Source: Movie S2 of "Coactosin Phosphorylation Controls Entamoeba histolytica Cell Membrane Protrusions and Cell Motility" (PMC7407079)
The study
The authors work with trophozoites of the parasitic amoeba Entamoeba histolytica and ask whether phosphorylation of the actin-binding protein EhCoactosin at serine 147 matters for how the cells behave. HM-1:IMSS strain trophozoites overexpress HA-tagged EhCoactosin variants from a tetracycline-inducible plasmid; the genomic copy of the gene is still present.

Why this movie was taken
To show the output of automated protrusion tracking on one representative trophozoite per line. Four labelled panels: Empty vector (top), and below, left to right, Coac-Wt (wild type), Coac-A (S147A, cannot be phosphorylated) and Coac-D (S147D, mimics phosphorylation). Cells were induced for 24 h and settled on glass-bottom dishes in medium. Transmitted light, 20x objective, no fluorescent marker. Coloured lines and dots are tracks of protrusions detected by the ImageJ plugin QuimP, overlaid on the images; the meaning of each colour is not stated for this movie. Other cells may be in view. One frame every 0.4 s for 3 min, played at 15 frames per second; no clock. Scale bars 25 µm.

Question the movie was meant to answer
Where and how often does each line form membrane protrusions, and do the lines differ?

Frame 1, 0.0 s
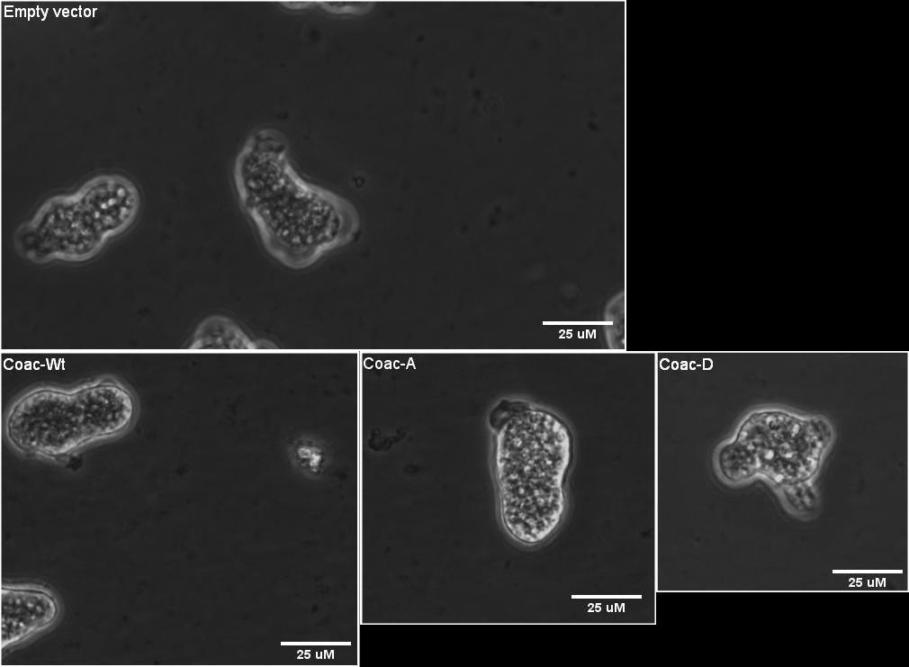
These amoebae move by pushing out rounded protrusions. In *Entamoeba* on glass, other work finds blebs and pseudopodia that fill along pressure gradients inside the cell (PMC11302856). In a bleb, contraction of the actomyosin cortex is thought to raise the pressure, membrane lifts off the actin layer or pushes through it, fluid cytoplasm pours in, and a new cortex assembles underneath. A cell that keeps this at one end travels persistently, while one that does it all round goes nowhere. EhCoactosin, an ADF-homology protein, binds and stabilises actin filaments (PMC4161475), so its phosphorylation at S147 could tune how firmly the cortex holds or where it gives way. Since the genomic copy remains, any effect must act on top of the normal protein.

No tracks are drawn yet, so this is a starting posture. The smaller of the two whole empty-vector cells has a rounded, granule-filled end and tapers to a darker, narrow tail. Its larger neighbour is bent, with granule-poor cytoplasm at its broad end, probably a protrusion, and a darker knob opposite that may be the uroid. The Coac-Wt cell is a smooth, waisted oblong, its granules reaching close to the membrane except at a low, clear bulge on one shoulder. The Coac-A cell is similarly elongated and smooth-sided, with one dark cap that could be uroid or attached material. The Coac-D cell differs: lobes project from several sides, suggesting no single dominant front. One frame cannot separate growing lobes from retracting ones.

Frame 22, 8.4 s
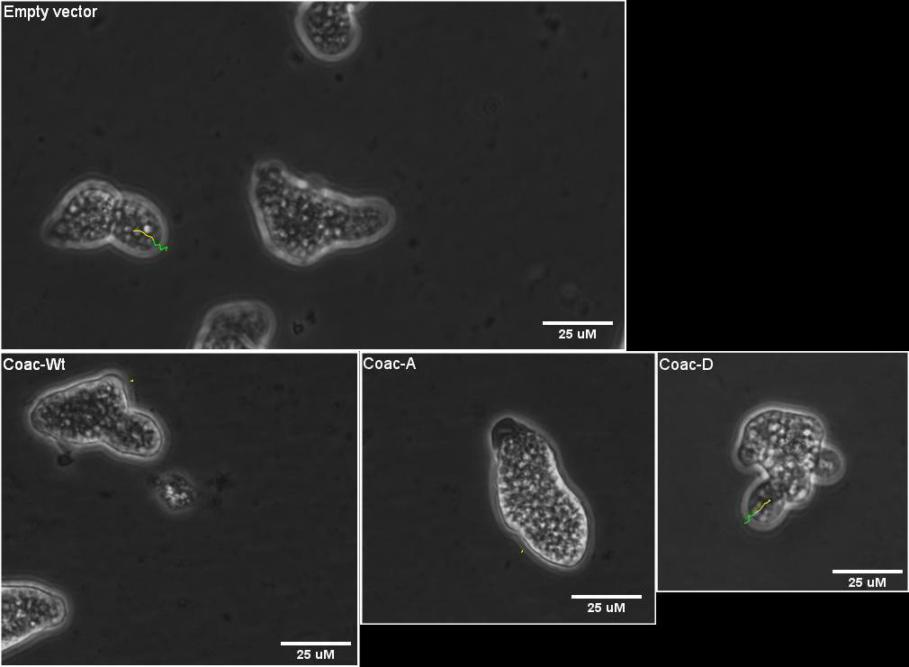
All four tracked cells are blebbing, and the sequence supports pressure-driven protrusion. In the empty-vector panel the tracked cell is the smaller, tapered one. Opposite its narrow tail it raises a clear cap between 4.0 and 5.6 s, with an arc at its base that is probably the old cortex; by 7.2 s granules have poured through. The Coac-Wt cell raises two bulges at one end by 1.6 s. The lower swells and fills within about 4 s, while the shoulder bulge stalls, perhaps because flow into the winner relieves local pressure.

The Coac-A cell bulges beside the end opposite its dark cap, then that whole end fills and advances. The cap stays at the rear, favouring a uroid. The Coac-D cell instead blebs on one flank near 4 s, then from its lower end on the other side, while its original left lobe shrinks. Its front is shifting, but 8 s is too short to compare rates.

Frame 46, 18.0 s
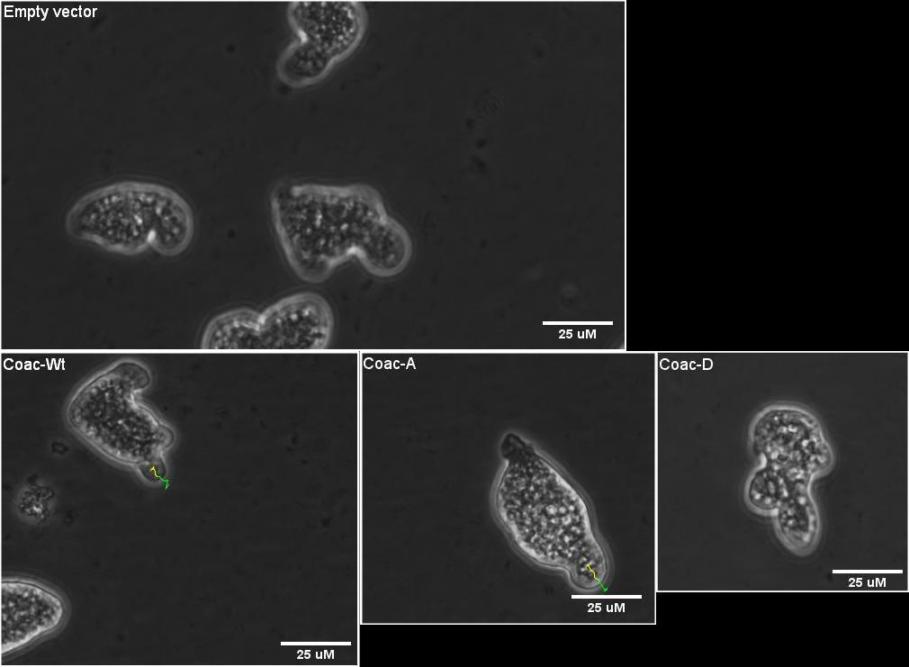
Each cell is now on its next round of blebbing, and where the new bleb opens relative to the last one sets whether the cell advances or is pulled two ways. The empty-vector cell's front pauses until about 12 s, then lifts a clear cap beside the previous lobe; granules fill it by 16.4 s and the cell curves around a sharp cleft. Coac-A blebs again at the end opposite its dark cap, which narrows into a tail, strengthening the uroid reading.

Coac-Wt is the divided one: the shoulder I called stalled swells again at 8.4-11.6 s and stays granule-poor, then two small blebs open at the opposite lobe from about 14.8 s. Only one of these is tracked, so tracks may undercount protrusions. Coac-D sends a bleb from beside its lower lobe at 13.2 s, filled by 18 s, while its flank bleb shrinks, so for now it too favours one end. Cortex strength probably decides these sites, but actin is unseen.

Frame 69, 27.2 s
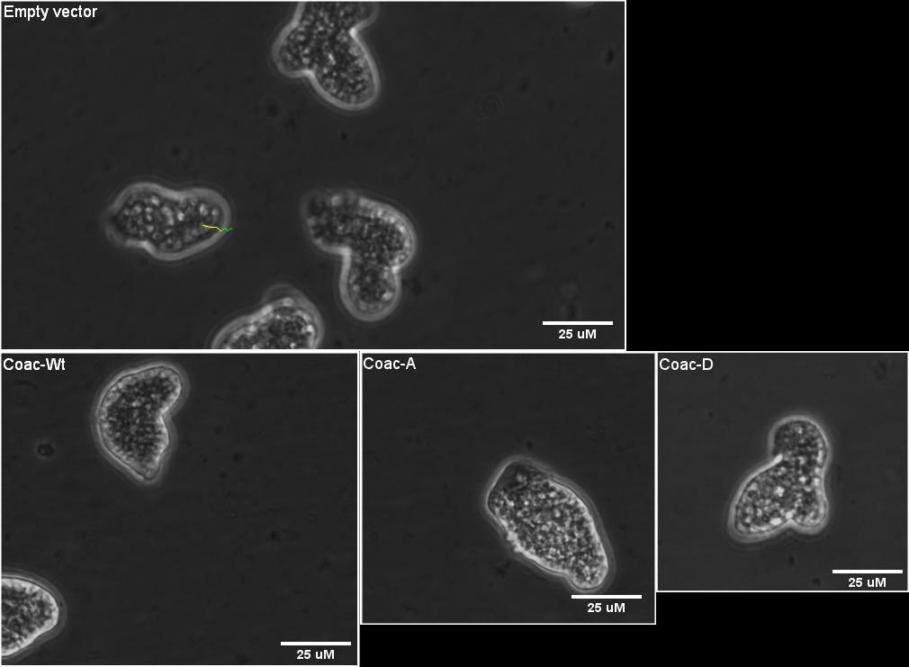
Blebbing now redirects three of the four tracked cells, because pressure and cytoplasm seem to follow the newest weak spot in the cortex, and older lobes empty to supply it. The empty-vector cell is the exception. It rounds up until about 22 s, then lifts a clear cap at its existing front by 24.0 s, and granules fill it by 27.2 s, so it resumes its course. Its untracked central neighbour instead blebs sideways from its front lobe and turns.

The Coac-Wt cell settles its contest: a bleb opens in the hollow below the shoulder at 19.6 s and merges with it by 24 s, while the opposite blebs flatten. The Coac-D cell starts at several sites at 19.6 s, but its left lobe wins by 22.4 s as the lower one shortens, so the single front I suggested did not last.

The Coac-A cell is quiet until about 24 s, then bulges beside its dark cap and broadens there. If that cap was a uroid, it was not a fixed rear.

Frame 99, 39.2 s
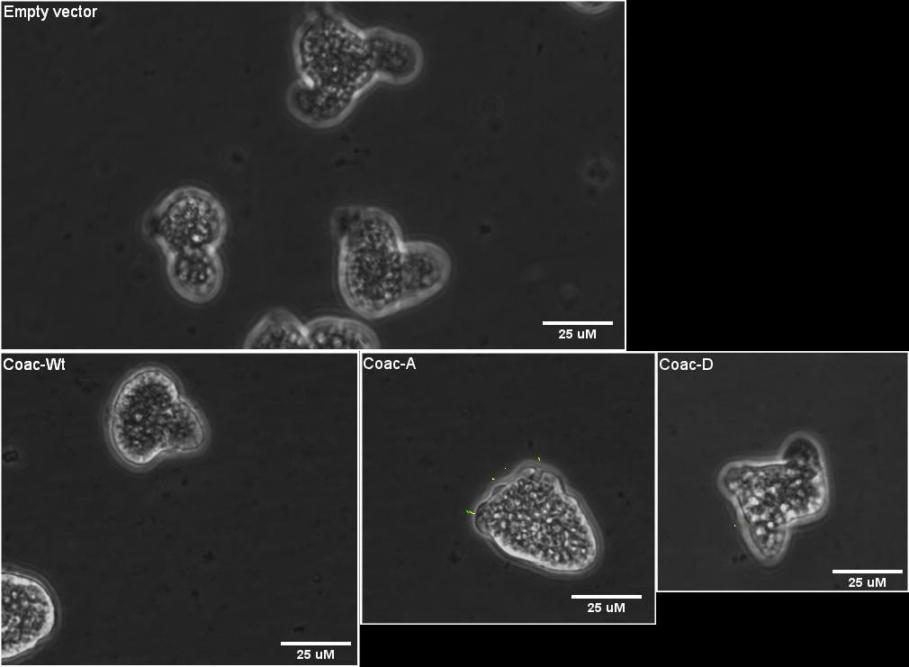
Each pressure release now sends cytoplasm through a fresh opening, and in the Coac-Wt cell the old cortex shows as a barrier. A clear bleb opens in that cell's hollow by 31.2 s and expands by 33.2 s, while granules stay behind a sharp line at its base. From about 35 s granules spill in at one end of the line, and the rest of it fades by about 37 s, so the barrier has probably been dismantled piecemeal rather than burst all at once. In *Dictyostelium*, concave membrane favours blebbing (PMC5532237), perhaps the case here.

The empty-vector cell did not keep the course I said it had resumed: its front rounds off, a flank bleb opens near 33 s, and granules pass a narrow neck to make a dumbbell by 37-39 s. Its untracked neighbours also bleb sideways, so turning is not peculiar to one line.

Coac-D extends its left lobe by 31.2 s, then a lower one by 35.2 s, while its upper lobe darkens and shrinks, remaining multipolar. Coac-A instead shortens and broadens, with several shallow, clear bulges along the formerly dark-capped end by 39.2 s, but no deep lobe.

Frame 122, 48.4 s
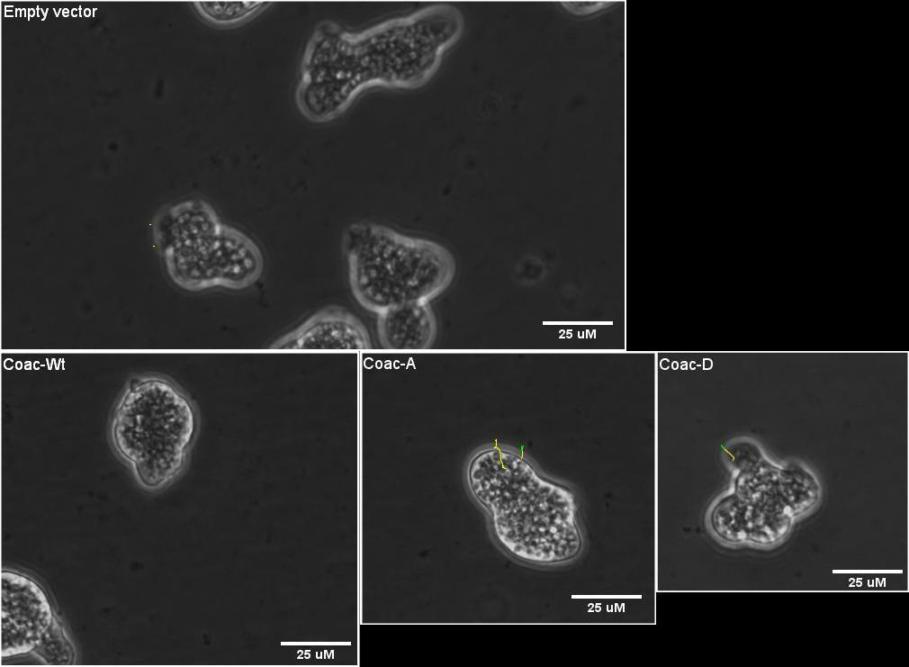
Cytoplasm now refills blebs within about 2-4 s of their opening, so a cell's shape is rebuilt by single pressure releases. The Coac-A cell, which had raised only shallow bulges since about 24 s, shows this best: a clear bulge at its broad end flattens by 42.4 s, then a small bleb opens at one corner at 44.0 s, and granules pour in until it is a full lobe by 46.8 s. The abandoned bulges were probably weak spots that resealed or lost pressure to this one. That lobe carries up to three tracks, so tracks can split one protrusion as well as miss some.

The empty-vector cell turns again, blebbing from the flank near its former neck at 42.4 s. Its central neighbour opens a clear bleb on a non-concave edge, which granules enter by 48.4 s, so concavity is not required. Coac-Wt blebs below its shoulder at 40.8 s and becomes a pear with one tapered front. Coac-D fills a lower-left lobe, then lifts a granule-poor bleb on its upper side from 46.8 s, staying multipolar.

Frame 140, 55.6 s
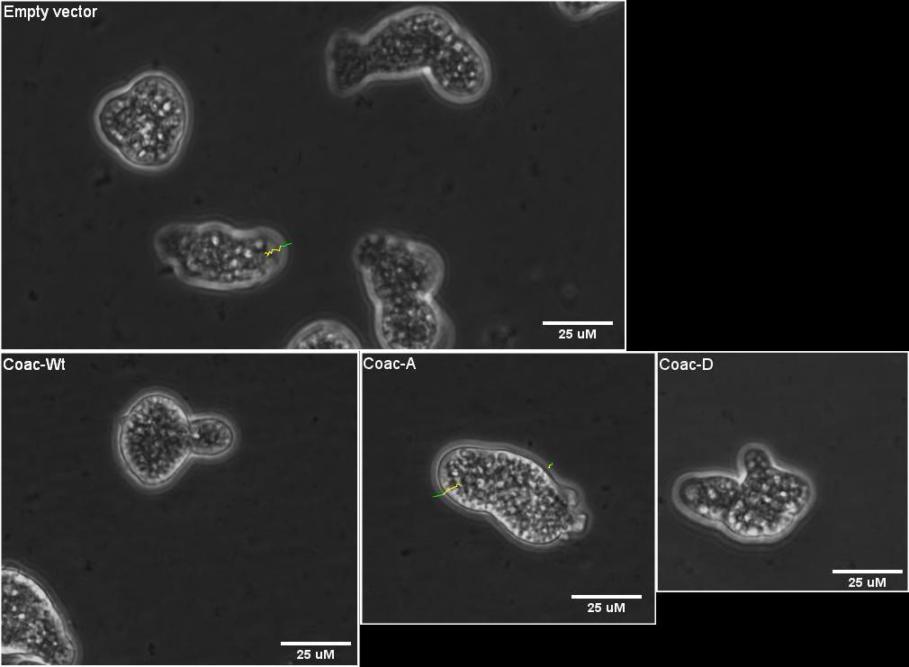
Cytoplasm follows the newest opening again, but the cells differ in how far that opening lies from the last one. The Coac-Wt cell absorbs its tapered end and is nearly oval by 50.8 s, so the single front I described did not last. A clear bleb then bursts from its smooth flank at 52.0 s and granules enter through a narrow neck by 54.4 s. The neck suggests a local cortical gap with firm edges, and this convex site again argues against concavity being required.

The empty-vector cell instead smooths out its cleft and lengthens toward its existing lobe, lifting a clear cap there from about 53 s while its dark end trails.

The Coac-A cell lifts a clear cap on one side of its recent lobe at 52.4 s, and granules fill it by 54.8 s, so the front curves as the cell elongates. Crumpled membrane gathers at the opposite end from about 51 s. This is probably a uroid reforming, with slack surface left as cytoplasm moves forward. Coac-D's upper bleb stalls and narrows while a left-hand bleb opens by 52.0 s and fills within about 2 s, probably drawing pressure away from it.

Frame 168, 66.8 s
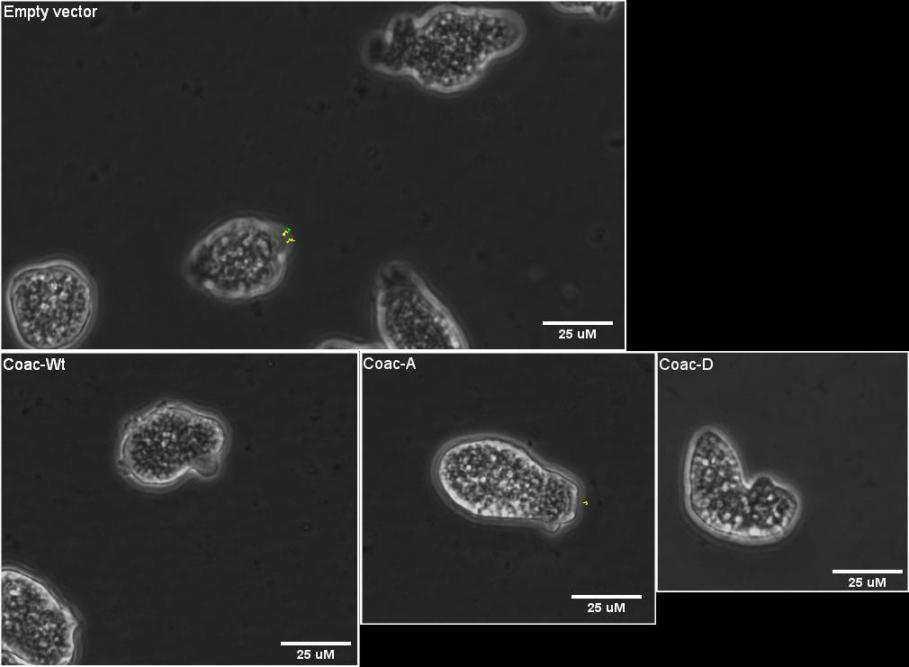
The cells split between gathering in their bodies and opening new blebs. The empty-vector cell pulls in its trailing end and shortens to an egg shape by about 63 s. Its granule-poor front margin stays shallow, and the tracks there mark only small ripples, so contraction is probably outpacing protrusion for now. Its rounded neighbour travels over 70 µm without a leading lobe, too fast for crawling, so it is probably loosely attached and carried by fluid.

The Coac-Wt cell's lobe widens at its neck as the body shrinks and its rear surface crumples. A granule-poor bleb then opens in the hollow beside the lobe by 63-65 s, a concave site this time. The Coac-D cell makes the biggest move: a bleb from the upper side of its left lobe lengthens by 63.2 s and fills by 64.8 s, while its old upper bleb shrinks to a knob.

The Coac-A cell opens no clear new lobe; its front stays smooth and nearly still while its rear narrows into a crumpled tail, supporting a re-formed uroid.

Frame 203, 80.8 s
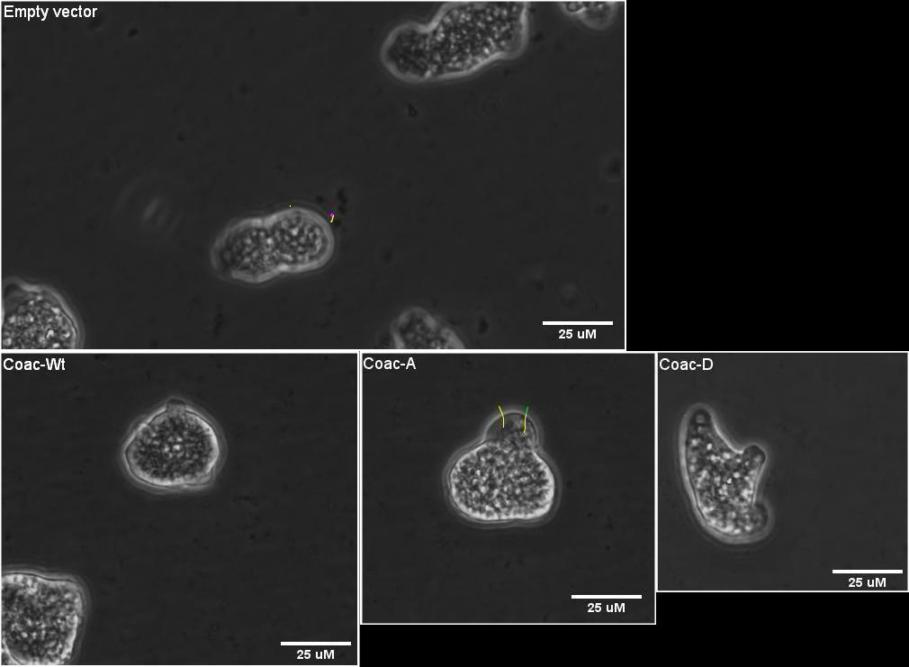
Pressure building in compact cells now seems to find release far from the old axis. The Coac-A cell shows this best: it draws its tail into the body by 76-78 s, with only a shallow clear bulge at the tail's corner. A granule-poor sliver then lifts from its flank at 78.4 s and becomes a broad dome by 80.8 s, with granules already streaming through a narrow neck. Contraction of the tail probably raised the pressure, and the neck suggests a local breach in the cortex. The uroid I described was therefore transient and did not hold the cell's axis.

The Coac-Wt cell also rounds up, absorbing its hollow bleb, but releases only a small clear knob by 80.8 s. The empty-vector cell gathers until 73.6 s, then extends and fills a lobe at its existing front by 78.4 s, keeping its heading. The Coac-D cell sends a narrow finger from its left lobe by 73.6 s, then shrinks it to a knob as a neighbouring lobe regrows, so its blebs still compete.

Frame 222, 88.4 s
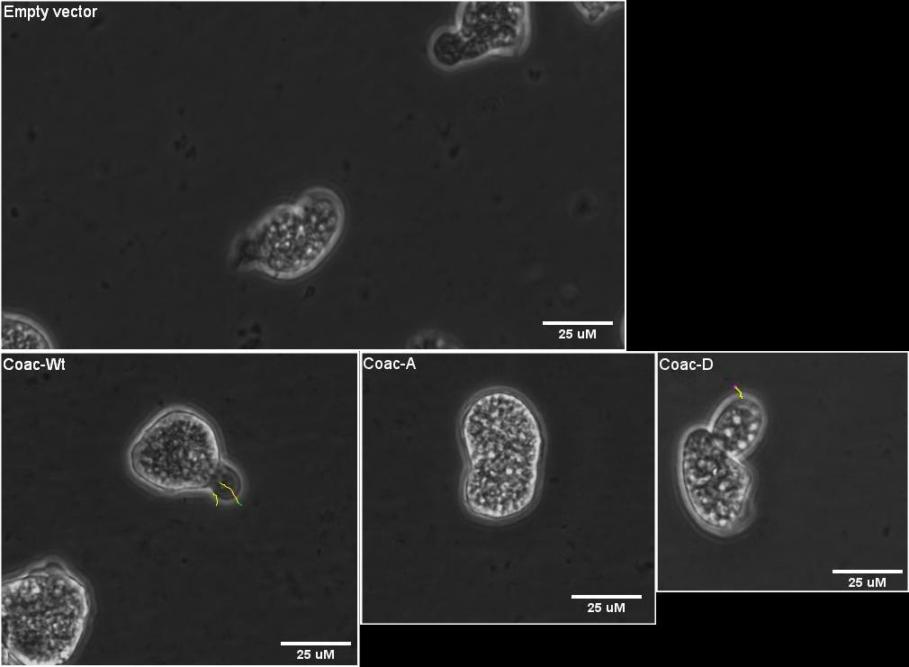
Each cell now vents its pressure through one main opening, and the fate of the neck shows how the cortex copes. In the Coac-A cell, granules fill the flank dome by 82.0 s and it lengthens until about 83 s. The neck then widens into a shallow waist and the cell stays nearly still, so the old cortex there has probably been dismantled and pressure has evened out.

The Coac-D cell opens a bleb in the hollow between its left lobe and knob at 83.2 s. Granules enter by 84.8 s, and the bleb becomes a long lobe behind a sharp cleft while the knob is absorbed and the left lobe shrinks. This concave site again turns the front.

The Coac-Wt cell absorbs its knob, then balloons from another side between 86.0 and 88.4 s; granules remain behind the narrow neck. The empty-vector cell instead lifts a clear cap at its existing front by 84.8 s and fills it by 88.4 s while its opposite end narrows into a dark tail, the most uroid-like posture here.

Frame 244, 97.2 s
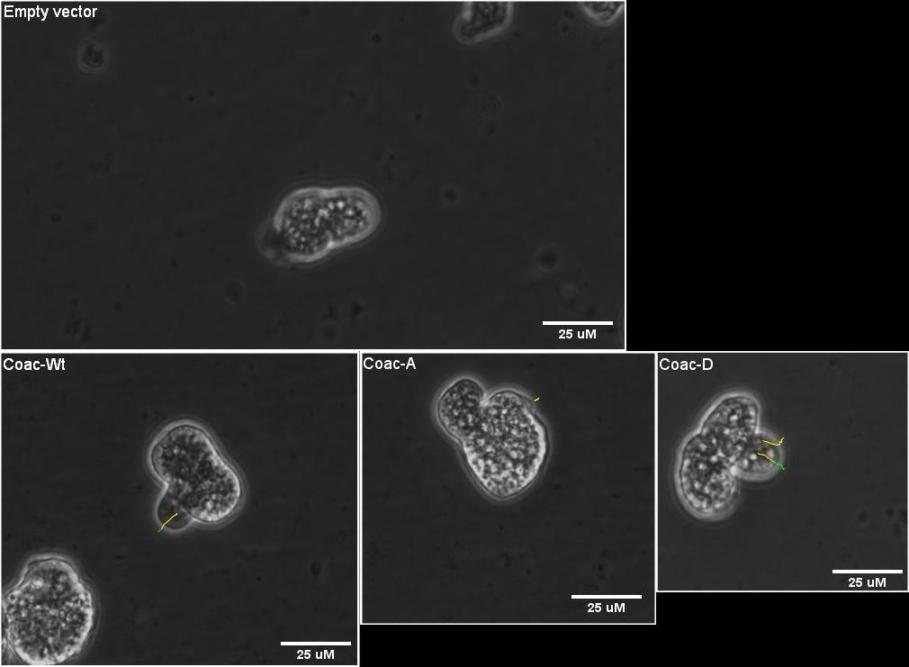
Each cell absorbs its last lobe and vents again, and in the Coac-Wt and Coac-D cells the new bleb opens at or near the junction the old one left. The Coac-Wt balloon fills by 91-93 s and its neck widens into a waist. A clear bleb then lifts from that waist at 95.6 s and grows by 97.2 s, most granules still behind it. The Coac-D cell lengthens its upper lobe until about 93 s as the cleft smooths, then blebs from the flank beside the former junction at 94.4 s, with some granules inside by 97.2 s. Cortex just rebuilt or remodelled there is probably weaker, though concavity could also help.

The calm I read as evened-out pressure in Coac-A was brief: a small bleb opens on its shoulder at 90.0 s and becomes a granule-filled, narrow-necked lobe by about 94 s. The empty-vector cell instead extends its existing front from 91.2 s, veering slightly while its dark tail follows, so it keeps its polarity.

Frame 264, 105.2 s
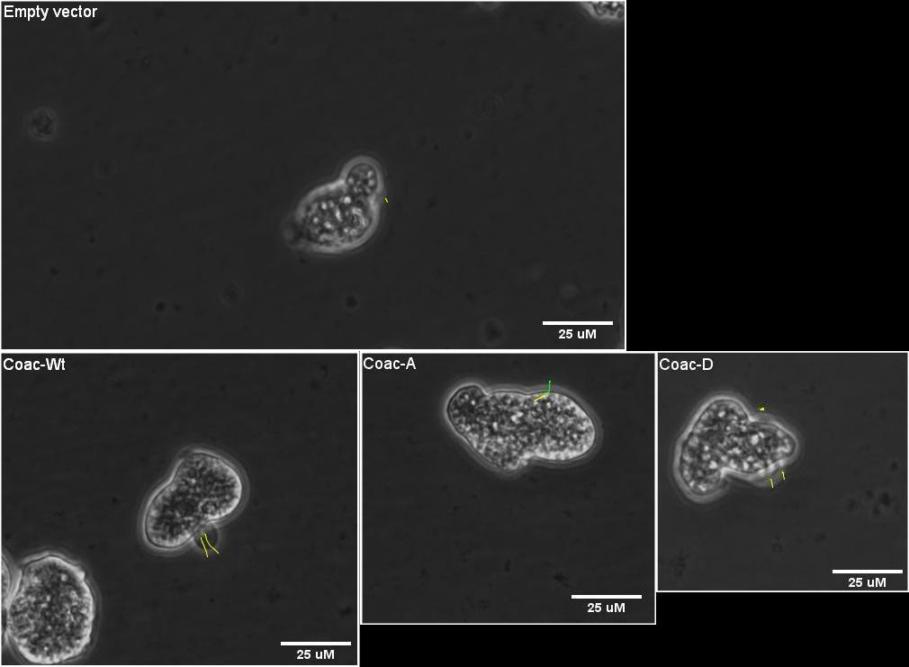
Cytoplasm again drains toward the newest cortical opening, most dramatically in the Coac-A cell. It lifts a granule-poor bulge on the shoulder facing away from its last lobe at 100.0 s, and granules enter by 102.4 s. By 104-105 s the bulge is a broad end, while the old lower body shrinks to a crumpled stub. The neck vanishes within seconds, so the breach probably widened as the surrounding cortex yielded, letting the body empty into it.

The empty-vector cell opens a small bleb at one corner of its front at 100.0 s, which becomes a narrow-necked, granule-filled knob by 105.2 s. Its dark tail stays put, so polarity holds even as the heading swings.

The Coac-Wt bleb fills by about 100 s, and a new clear bleb then opens in the hollow beside it by 105.2 s, again at the junction. Coac-D instead extends its flank lobe into a taper by 100-101 s, pauses, then bulges shallowly along that same lobe, briefly keeping one front.

